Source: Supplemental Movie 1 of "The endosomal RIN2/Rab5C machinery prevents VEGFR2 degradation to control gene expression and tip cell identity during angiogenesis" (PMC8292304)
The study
The authors test what the early endosomal GTPase Rab5C and its activator RIN2 do in VEGF receptor 2 traffic, VEGF signalling and blood vessel sprouting, in human endothelial cells and zebrafish embryos.

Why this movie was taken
It is the control for a knockdown of Rab5c. A living Tg(kdrl:GFP)s843 zebrafish embryo, injected with control morpholino, was filmed by confocal time-lapse during formation of the intersegmental vessels (ISVs). GFP marks all vascular endothelial cells, shown here in greyscale. Single panel. Filming began at 20 h post-fertilization, one image every 15 min; the legend says 6 h, while the printed clock runs from 0 to 6 h 45 min. Scale bar 10 µm.

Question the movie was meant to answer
How do the ISVs and their endothelial cells change in position, length and shape over this period in a control embryo?

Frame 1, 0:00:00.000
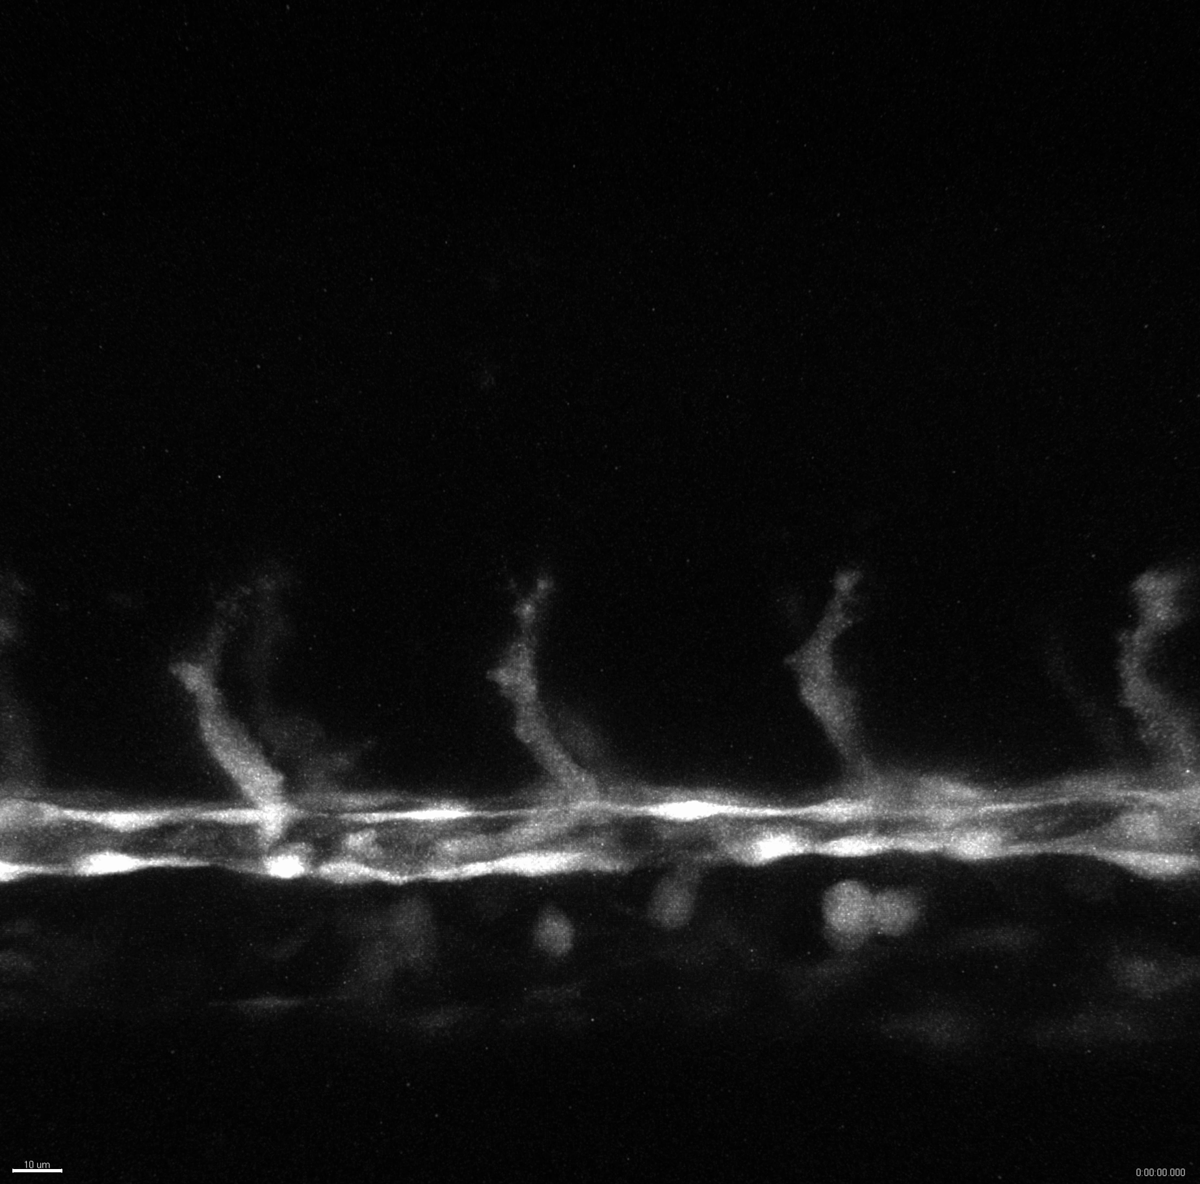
The dorsal aorta of this embryo has already begun angiogenesis, sending out one intersegmental sprout per segment at regular spacing. Kdrl:GFP fills the endothelial cells: the aorta appears as two bright walls with thicker, probably nucleus-containing, cell bodies and a dimmer space between them, consistent with a lumen. Fainter sprouts beside the sharp ones probably belong to the other flank. The rounded GFP-positive cells beneath the aorta could be angioblasts or venous or blood precursors; the frame cannot tell.

In zebrafish, Vegfa from the somites activates VEGF receptors on aortic cells. A tip cell leads each sprout dorsally along the somite boundary, stalk cells follow, and neighbouring tips later join as the dorsal longitudinal anastomotic vessel (DLAV). Rab5 GTPases direct internalised VEGFR2 through early endosomes, affecting how long it signals or survives. This embryo, presumably the control, sets the normal pace against which Rab5c loss is judged.

At a nominal 20 hpf, the sprouts reach roughly 45 to 50 µm above the aorta, still rooted in its dorsal side. That is tall for the stated age, since sprouts elsewhere arise at about 21 hpf [PMC6499541], so the embryo may be somewhat older. Each sprout bends about 30 µm above the aorta, probably at the apex of the chevron-shaped boundary near the horizontal myoseptum. The bulkiest part of the leading cell usually sits at this bend, while a thin, forked or knobbly tip already probes 15 to 20 µm dorsal to it. The tissue further dorsal contains no vessels yet, so the sprouts are still leading and unconnected.

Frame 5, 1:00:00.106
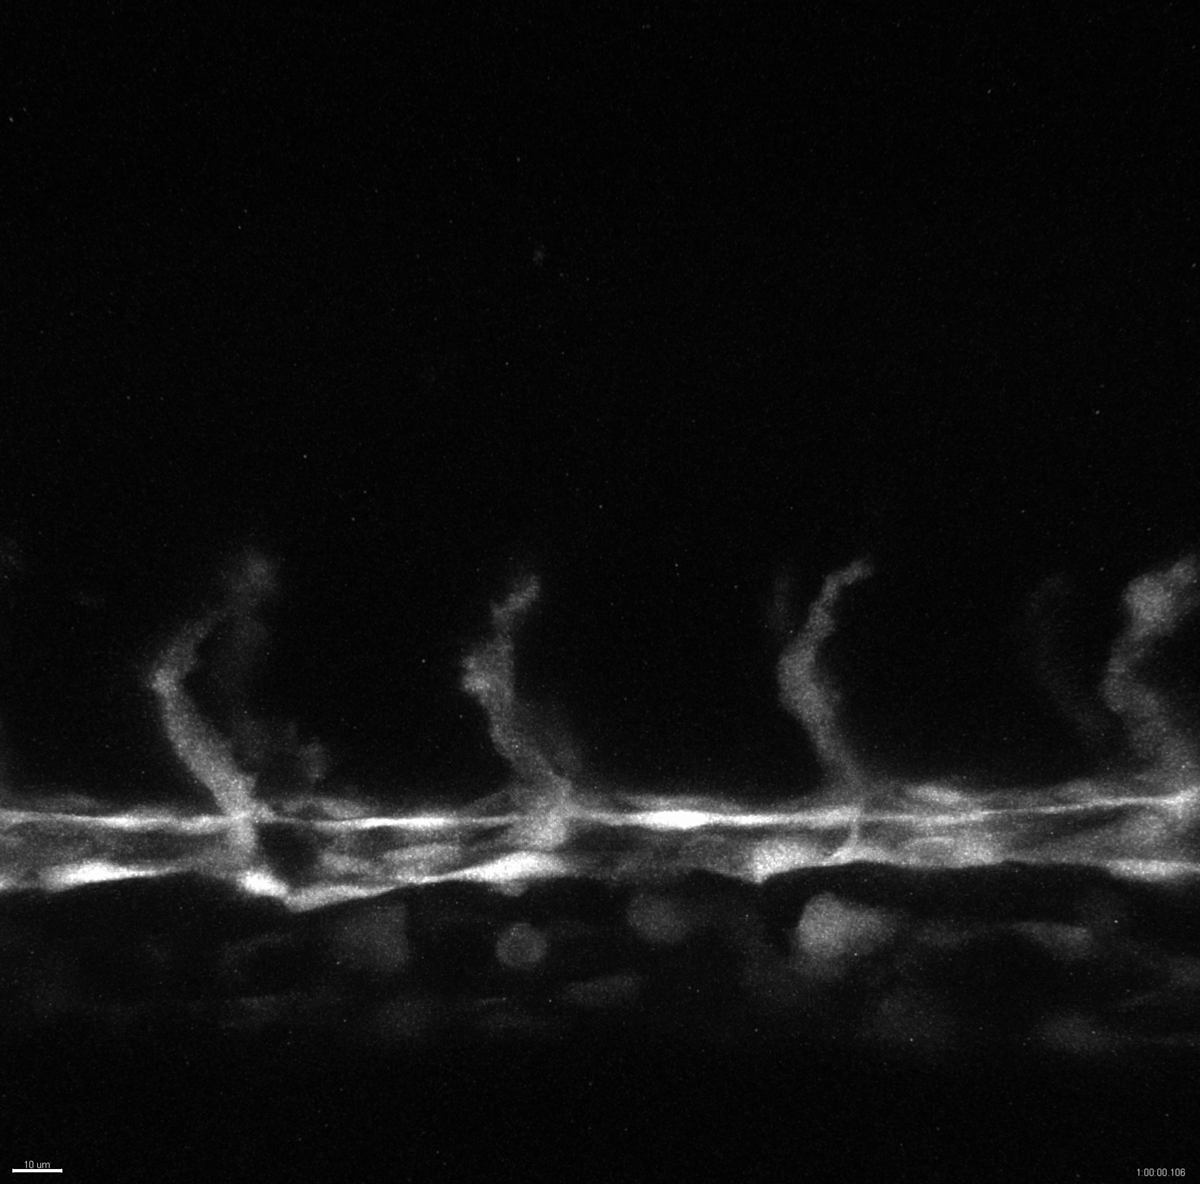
The sprouts spend this hour reshaping more than lengthening: their tips gain only a few micrometres over the aortic roof, too little to call steady advance. The clearest change is in the sprout that began with only a faint wisp above its bend. Its leading cell first puts out short branched protrusions there, then fills a broader dorsal arm, probably by moving cytoplasm past the bend. Another sprout loses its side spike and becomes smoother, as if exploratory protrusions are being withdrawn while one direction is kept. The bends stay about 30 µm above the aorta, so the tips are probing well dorsal of the presumed myoseptum while much of the cell remains at it. In other embryos the leading cell typically divides on reaching the myoseptum before one daughter moves on [PMC8412281]; that could explain this pace, but no division is visible here.

The aorta is remodelling at the same time. Beside the first sprout's root, a dark gap opens progressively and the ventral wall bows outward by roughly 3 to 4 µm, probably as lumen expands, although cell rearrangement could also do this. The sprouts stay rooted, and broad GFP-filled material at the second base suggests an aortic cell positioned to contribute to the stalk.

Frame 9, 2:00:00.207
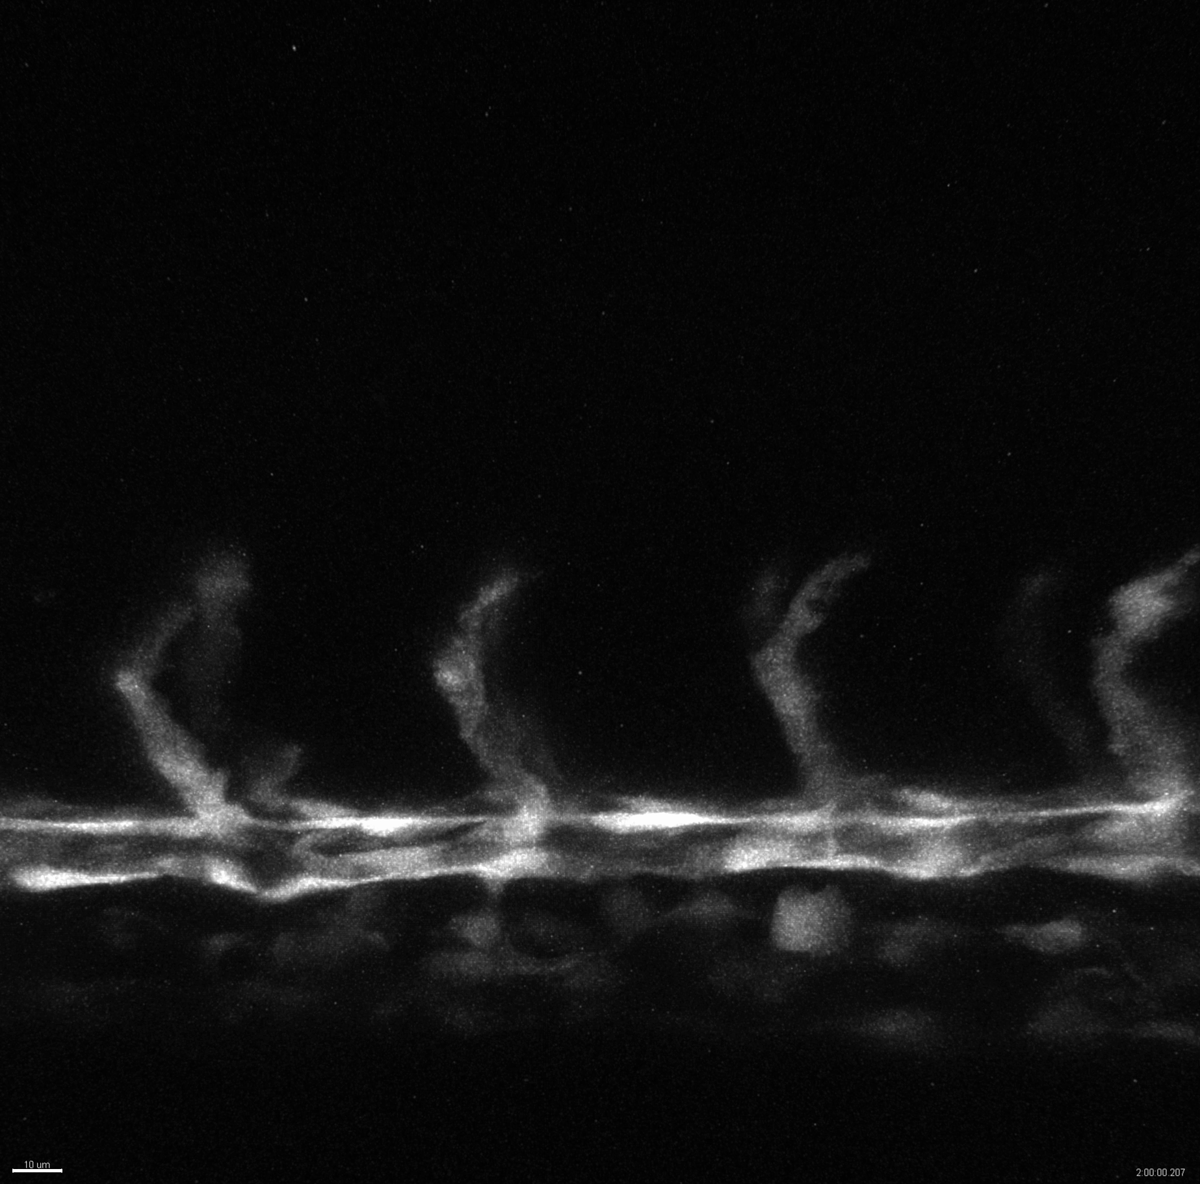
The sprouts spend a second hour almost stalled, with tips only 1 to 2 µm further above the aortic roof and about 20 µm dorsal of the bend, but their leading cells keep probing. The third sprout's tip shortens and forks, then re-extends into a broader arm around a small dark gap, which could be a space between two protrusions or a vacuole. This looks like guidance being tested rather than lost growth. Beside the first root, a short, fainter sprout becomes more clearly joined to the aortic roof.

The newest activity is ventral: a rounded cell below the second root, only briefly touched by thin spikes from the aortic floor in the previous hour, becomes linked to it by a thin process and grows less round. In other embryos, venous-fated cells leave the aorta ventrally to build the cardinal vein; here, the direction of movement is unclear.

Inside the aorta, an elongated slit opens between GFP-positive cells, probably as they separate around lumen. The earlier ventral bow partly flattens, by roughly 2 µm, so cell rearrangement now explains it better than steady lumen expansion.

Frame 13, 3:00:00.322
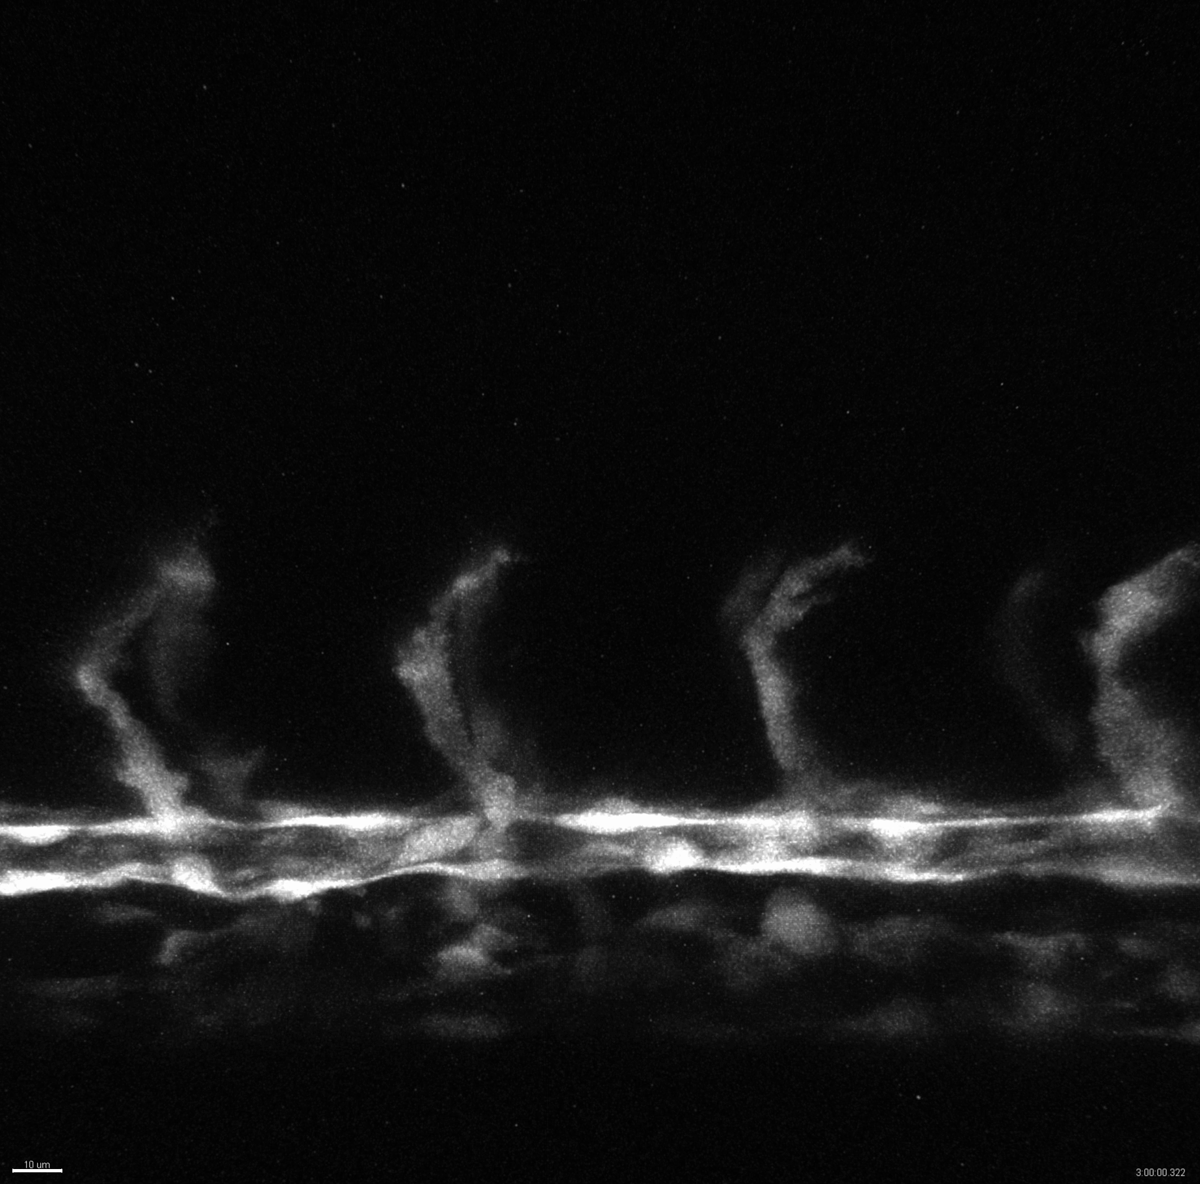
The sprouts begin to creep forward while their cells keep changing shape. Above the aortic roof, the second tip gains about 4 to 5 µm and the first and third about 3 µm each, still with no fast run. The third leading cell frays into several short branches, while the first sprout's stalk slims below its bend and keeps short spikes near the root. The low sprout beside it spreads into a fork without lengthening.

Ventrally, a GFP-positive cell under the second root stretches from the aortic floor, rounds up, then stretches again. By the end, the brightest material lies about 5 µm further from the floor with its link mostly lost. This favours ventral departure, as in venous segregation elsewhere, though cells crossing at different depths could mimic it.

Inside the aorta, the earlier slit largely fills, so it was not a stable lumen opening. An elongated cell now lies obliquely toward the second root, perhaps rearranging within the wall or positioned to supply the stalk; it has not visibly entered.

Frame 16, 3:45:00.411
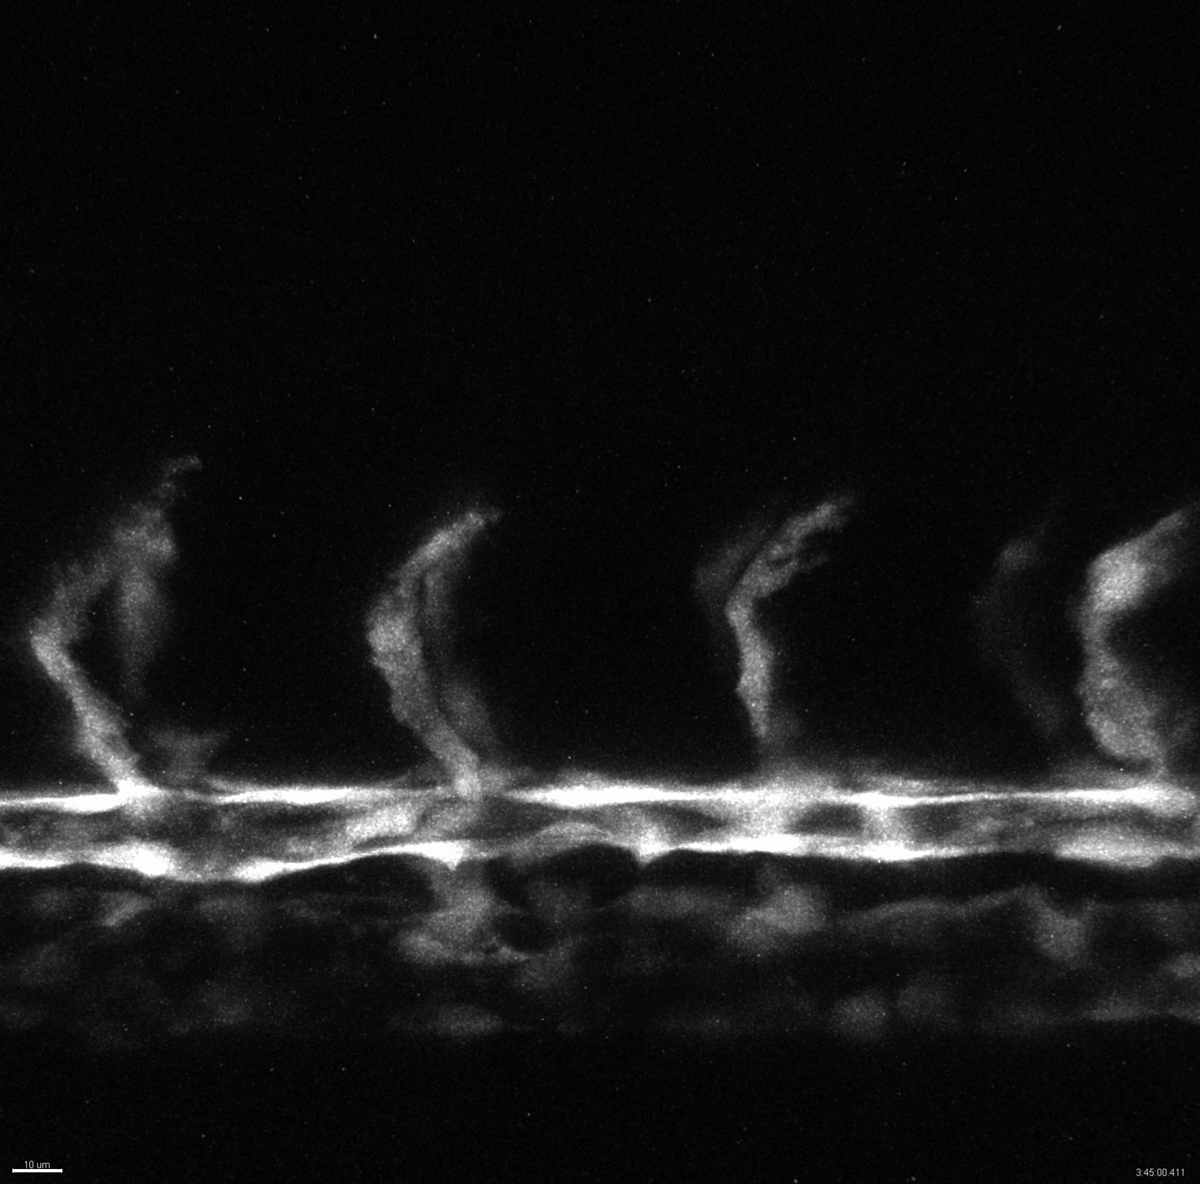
Tip cells are beginning to advance faster, well dorsal of the bend that probably marks the myoseptum. The first sprout gains about 5 to 6 µm above the aortic roof as its faint wisp becomes a thin, hooked process, and the second and third gain roughly 3 to 5 µm. Because the whole trunk shifts dorsally by about 5 µm, only these distances from the roof count as growth. The leading cells still probe, while the fourth sprout's lower body rounds up above a narrowed root, perhaps as a stalk cell leaves the aorta.

Beneath the second root, the ventral cell rejoins the aortic floor through a broad column, then spreads side processes. The link reported as mostly lost was therefore no completed departure. Neighbouring ventral cells become less round and form a more continuous strand, consistent with vein assembly, though direction of movement remains uncertain. Between the first and second roots, one or two small, dim spheres appear below the aorta at about 3:15 to 3:30 and are gone by 3:45; they could be cell fragments or small mobile cells.

Inside the aorta, dark spaces flank a cell bridge near the third root, probably forming lumen. The oblique cell lies slightly farther from the second root, weakening the idea that it supplies that stalk.

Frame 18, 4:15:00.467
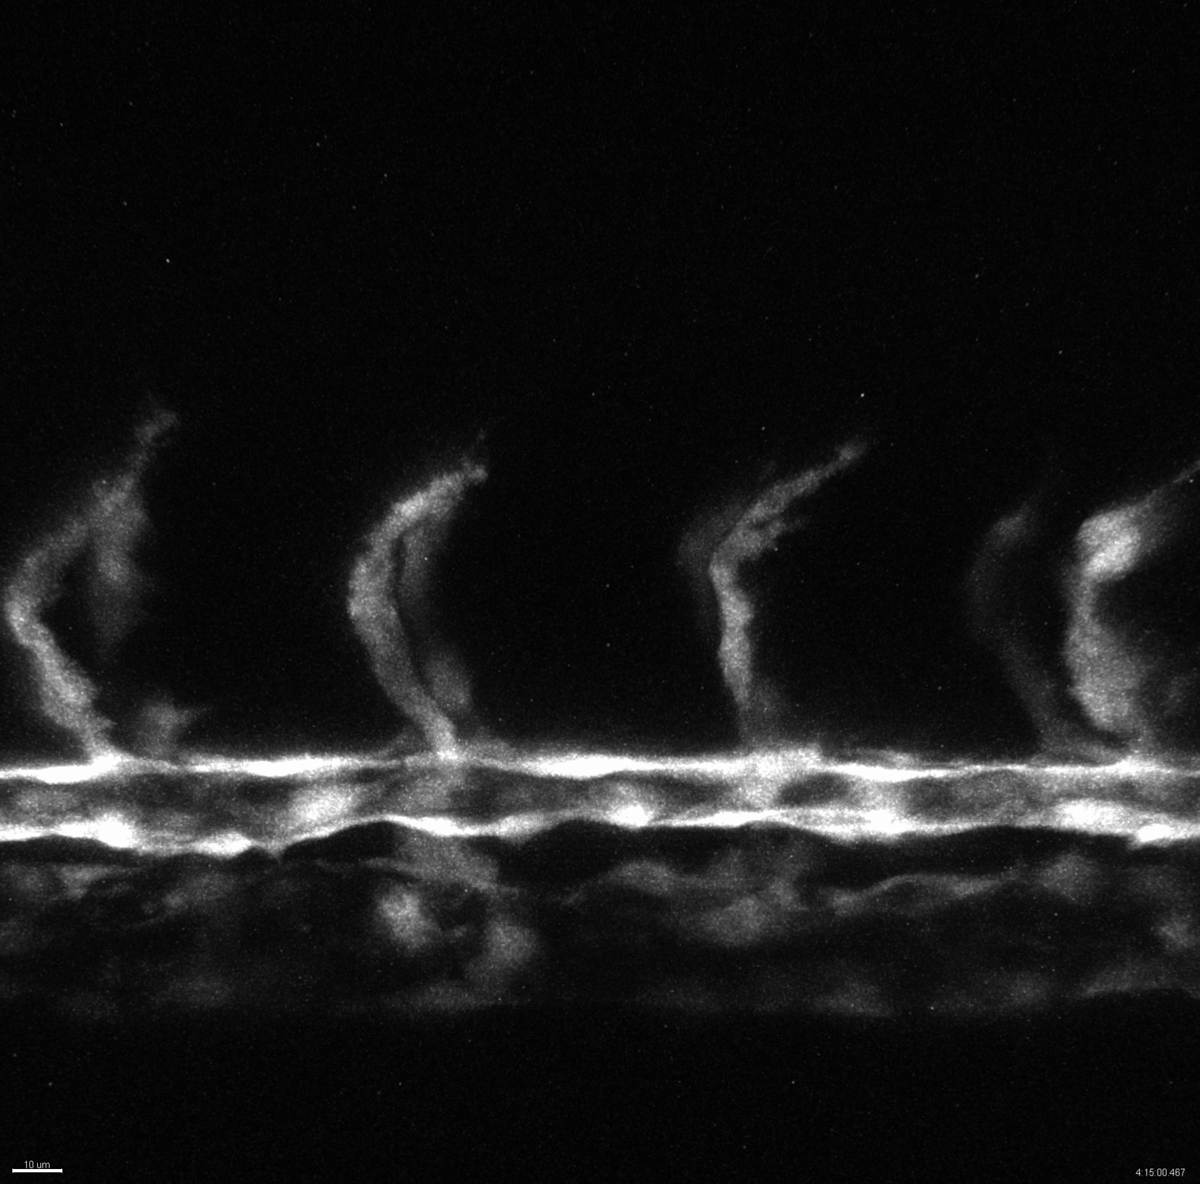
Tip cells are now advancing beyond the bend at different speeds. The third sprout gains most: it first sends out a thin process, then fills it out, rising roughly 6 µm further above the aortic roof and more along its oblique path. This order fits a protrusion that finds a route before cell body or cytoplasm follows. The first sprout remains the tallest, at about 72 to 75 µm, and gains at least 3 µm. The second's main tip gains barely 2 to 3 µm but puts out a faint spike, so it is probably still exploring. The trunk's dorsal shift, about 6 µm, is excluded.

Beneath the second root, the broad ventral column breaks up. A wedge stays joined to the aortic floor while two compact, GFP-positive bodies lie below it, without a clear link. Ventral departure is plausible again, but division or cells overlapping at different depths could look similar.

Inside the aorta, the oblique cell becomes rounder and lies several micrometres farther from the second root, making a contribution to that stalk still less likely.

